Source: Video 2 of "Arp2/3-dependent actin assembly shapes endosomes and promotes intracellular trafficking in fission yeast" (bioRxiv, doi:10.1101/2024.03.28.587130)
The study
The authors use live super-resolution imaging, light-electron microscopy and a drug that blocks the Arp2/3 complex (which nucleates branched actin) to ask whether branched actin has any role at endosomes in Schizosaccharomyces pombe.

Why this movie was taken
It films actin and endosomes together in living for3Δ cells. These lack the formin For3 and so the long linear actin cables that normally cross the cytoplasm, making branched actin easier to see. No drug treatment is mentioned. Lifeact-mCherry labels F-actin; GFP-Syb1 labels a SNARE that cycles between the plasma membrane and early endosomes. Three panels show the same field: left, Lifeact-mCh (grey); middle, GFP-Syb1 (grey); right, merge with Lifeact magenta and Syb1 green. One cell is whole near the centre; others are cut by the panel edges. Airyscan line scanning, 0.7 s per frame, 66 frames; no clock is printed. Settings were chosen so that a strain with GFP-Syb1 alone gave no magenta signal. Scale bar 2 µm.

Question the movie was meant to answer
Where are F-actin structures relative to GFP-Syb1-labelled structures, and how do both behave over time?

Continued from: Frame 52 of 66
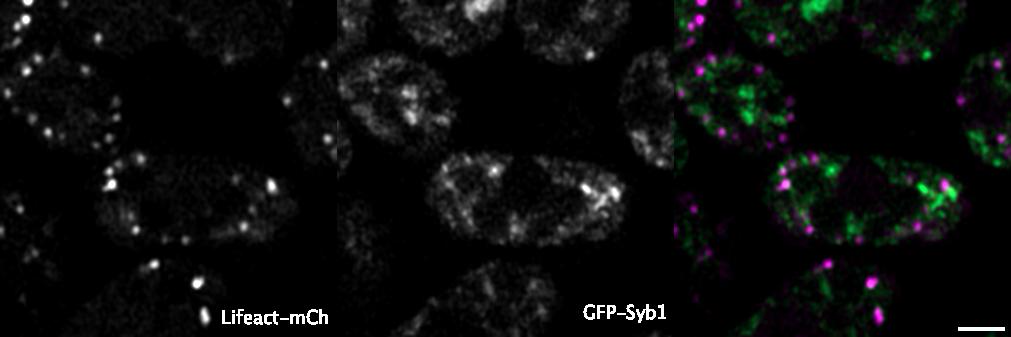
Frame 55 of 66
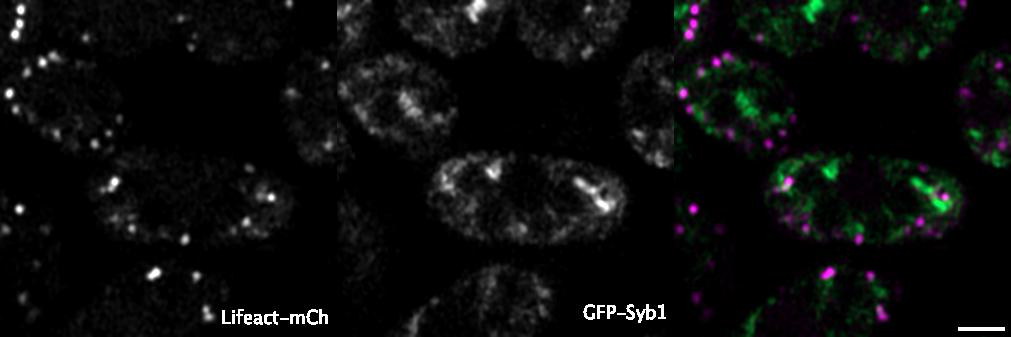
An actin patch is closing on a reorganizing endosome at the Syb1-rich pole. The short bar and its branched partner rearrange within 0.7 s into angled elements around the tip-side patch, and by 1.4 s they lie end to end as a straight tubule nearly 2 µm long. The separation I noted earlier was therefore reversible, and rotation explains it better than scission. The patch moves about 0.5 µm inward over the last 1.4 s, reaching the tubule's flank and beginning to dim, with weaker actin overlapping the membrane near the segments' junction. An internalized vesicle uncoating there would fit, as would endosomal actin; no fusion is resolved.

At the opposite pole, the upper-shoulder row fades while two tip patches converge and shift slightly inward, the lower one overlapping Syb1. The rod, which two inward-moving patches reached earlier, now abuts a third cortical patch that brightens in place, more likely endocytic assembly than endosomal actin. In the cell below, a second focus brightens beside an existing patch within 0.7 s, probably new nucleation, while another patch dims.

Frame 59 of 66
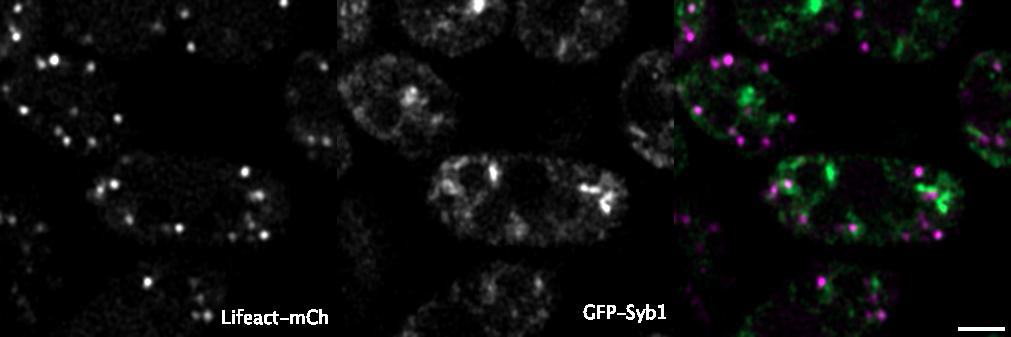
F-actin concentrates on the Syb1 tubule at the Syb1-rich pole just as that membrane bends. The patch and the weaker inner focus merge into a diffuse mass by 1.4 s, sharpen at 2.1 s into a bright structure over the segments' junction, then dim by 2.8 s. The tubule hinges there and becomes a short inner bar and a branched tip-side element, with actin beside the bar. Total actin around the junction rises by only about a fifth before dropping by more than a quarter, so the re-brightening is largely existing actin gathering into a smaller space. Two patches converging explains this at least as well as new assembly on the endosome, and rotation may account for the hinge.

On the lower side, the cortical patch stays bright, then shifts about 0.25 µm inward in the last 0.7 s onto the rod, as expected of an internalizing endocytic vesicle. The upper-flank patch and one near the lower tip brighten in place, fitting new endocytic sites.

In the cell below, paired patches collapse into a smear about 0.5 µm deeper within 0.7 s; actin there then re-brightens beside Syb1, through local nucleation or another patch entering focus.

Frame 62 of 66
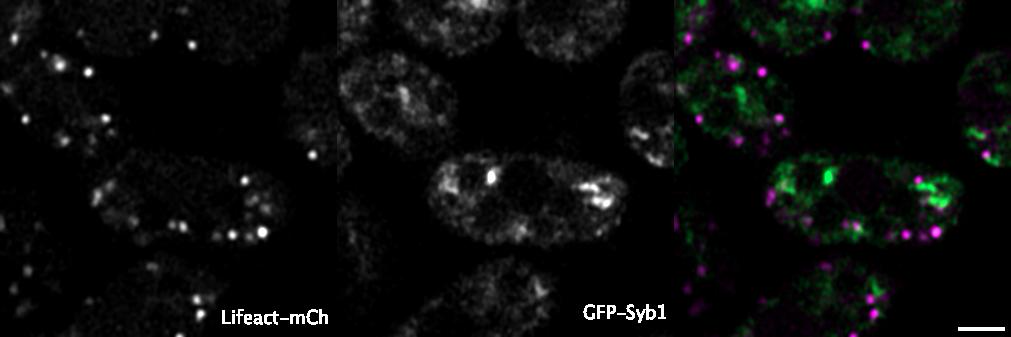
An endocytic patch completes an inward step and arrives beside the endosome at the Syb1-rich pole. The upper-flank patch, previously brightening in place, moves about 0.4 µm inward within 1.4 s, dims by about a quarter, then regains most of that brightness while staying at the inner end of a Syb1 bar. This supports reading it as endocytic, though its actin is not lost on arrival and no fusion is resolved. The inner actin focus behaves differently: it becomes compact between two Syb1 elements that lie nearly parallel by 1.4 s, then fades within 0.7 s while both membranes persist. Endosomal actin could be separating or bending them before disassembling, but a late-uncoating vesicle also fits.

On the lower flank, weak foci become a row of patches, probably through new Arp2/3 assembly. The lower-side patch dims modestly and jitters over or beside the rod for 2.1 s, while a weaker focus that was already next to it sharpens; contact here is sustained, without actin loss yet.

At the opposite pole, actin overlapping Syb1 weakens as a tip patch persists. A neighbouring cell's Syb1 briefly sharpens into a rod without detectable actin, probably by rotating in the section.

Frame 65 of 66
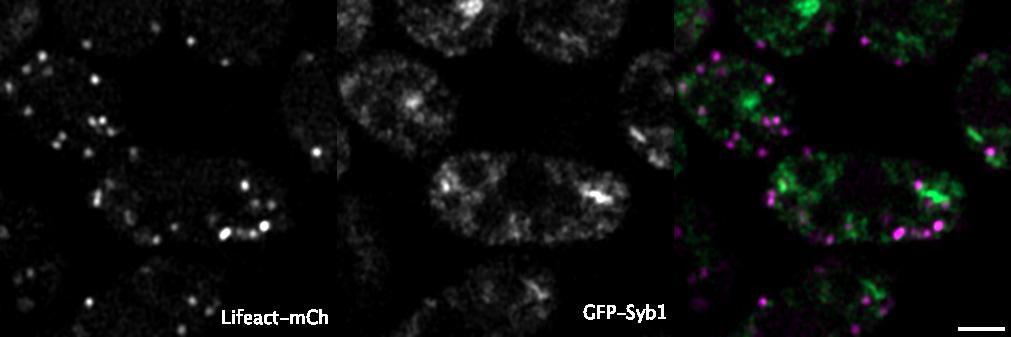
A third endocytic patch loses its actin on the rod. The lower-side patch, which had lain over this compartment for about 2 s, falls to about a fifth of its brightness within 0.7 s, together with its weaker neighbour, while diffuse Syb1 persists. This repeats the order seen twice before at this membrane and fits vesicles uncoating there; a weak focus returns by 2.1 s.

At the Syb1-rich pole, contact shows no such handover. Two Syb1 elements join into one bent tubule within 0.7 s, with the upper-flank patch at its inner end. That actin dims and overlaps the membrane at 1.4 s, then brightens at its edge by 2.1 s. Further actin assembly, a second patch or focus flicker could explain the recovery.

At the opposite pole, a small actin focus overlaps Syb1 as the membrane compacts, a good endosomal candidate, though an uncoating vesicle remains possible. The tip patch stays cortical and resolves into two.

A new lower-flank patch brightens within 0.7 s, fitting endocytic assembly, then appears to converge with its neighbour into one elongated structure. The second lateral compartment loses its bright core in the last 0.7 s without detectable actin, probably by tilting out of focus.

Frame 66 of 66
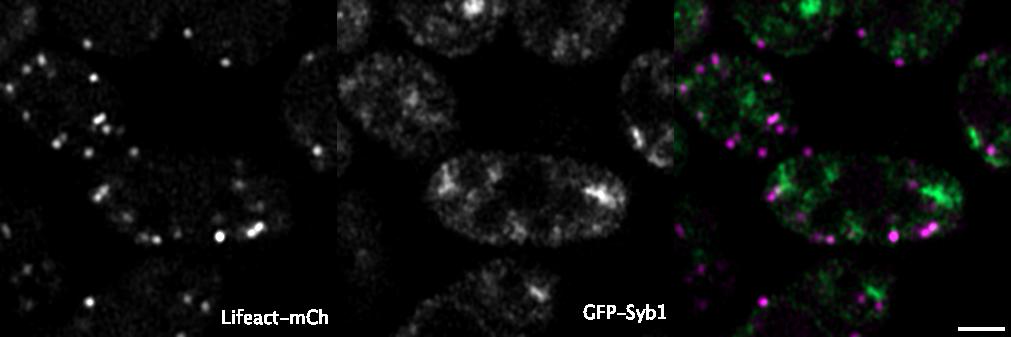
Branched actin at the two poles moves in opposite directions relative to the endosomes in this last 0.7 s. At the Syb1-rich pole, the upper-flank actin dims sharply and draws slightly away from the inner end of the tubule, which persists. Its recovery was therefore brief, and loss of contact fits disassembly or focus change better than stable attachment.

At the opposite pole, the inner member of the tip pair shifts about 0.3 µm inward as the compact Syb1 membrane elongates toward it, and the two now overlap. An internalizing endocytic vesicle meeting an endosome is likely, but endosomal actin or rotation of the membrane could look similar. The separate inner focus there weakens over Syb1.

The lower-flank row regroups into one compact patch and an elongated pair.

Across the movie, actin repeatedly touches Syb1 endosomes at their ends or edges without coating them. Transient contact is clear, but without Arp2/3 inhibition this cannot show that endosomes nucleate actin or need it.

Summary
F-actin patches assembled and disassembled over seconds beside longer-lived Syb1 membranes, known from other work to include early endosomes (PMC7265315). No long cables were visible, as expected without For3. Most patches were cortical, brightening nearly in place and sometimes moving inward as they dimmed, consistent with Arp2/3-driven endocytosis. Neighbouring sites were usually out of phase, but bright patches at the Syb1-rich pole roughly doubled at about 13–17 s.

The clearest pattern is at the rod, a Syb1 compartment on the cell's lower side. Three cortical patches in turn moved onto it, and each lost most of its actin within about a second while the membrane stayed, at about 4, 21 and 43 s. The second and third were visible for 8–9 s. A second lateral compartment across the cell had almost no actin contact throughout.

Syb1 membranes at the Syb1-rich pole repeatedly changed among compact masses, meshworks and tubules, reaching nearly 2 µm at about 37 s. Several apparent splits reversed, so rotation or focus change explains them better than scission. One polar contact lasted about 7 s before its actin was lost at 33–35 s. Actin concentrated over a bending tubule at about 40 s. By 45.5 s, another patch had moved onto Syb1 at the opposite pole. Vesicle fusion was never resolved.

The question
The movie answers partly. F-actin lies mainly in cortical patches, with weaker inner foci touching or overlapping Syb1 structures, usually at an end, edge or junction and never as a continuous coat. Frames 1, 34 and 52 show these arrangements. Frames 5–8, 28–31 and 59–63 show patches meeting the rod and losing actin; frames 38–52 show a longer polar contact ending the same way. Away from the cortex, Lifeact and Syb1 coincide in the same frame more than when frames are mismatched in time, by about 14% at the opposite pole but only about 4% at the crowded Syb1-rich pole. Some contact is therefore beyond chance, but much polar proximity is not informative. Repeated actin loss on arrival favours uncoating endocytic vesicles for the rod. Endosomal nucleation is not shown: at frames 55–59 total actin rose only about a fifth, so patches gathering may suffice. In the companion movie of the Arp2/3 subunit Arc5, signal lies mostly near the cortex, although its display hides weak signal, so inner Lifeact here need not be newly Arp2/3-built. No Arp2/3 inhibition was applied.

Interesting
1. One lateral Syb1 compartment receives three successive patches while the other receives almost none, though both stay in roughly the same place. A favoured endocytic site beside the rod may supply it. In budding yeast, vesicles travel to early endosomes along actin cables (PMC4775215); these encounters happen with no visible cable. The difference is fairly certain; its cause is a guess. Compare for3+ cells, track vesicle cargo onto each compartment, and image in 3D.

2. Actin gathers near a tubule's junction as it hinges (frames 55–59). Local nucleation might bend or divide the membrane. Confidence is low: this is one event, and most of the brightening is concentration. Image an Arp2/3 subunit, an early endocytic coat marker and Syb1 in fast volumes, with and without acute CK-666.

3. Patch assembly surges across several sites at the Syb1-rich pole (frames 19–26), and bright patches later gather on its lower flank. Shared polarity signals, such as Cdc42, might coordinate neighbouring sites. The surge is moderately certain; coordination is speculative. Track patches and active Cdc42 for minutes, testing clustering against randomized initiation times.

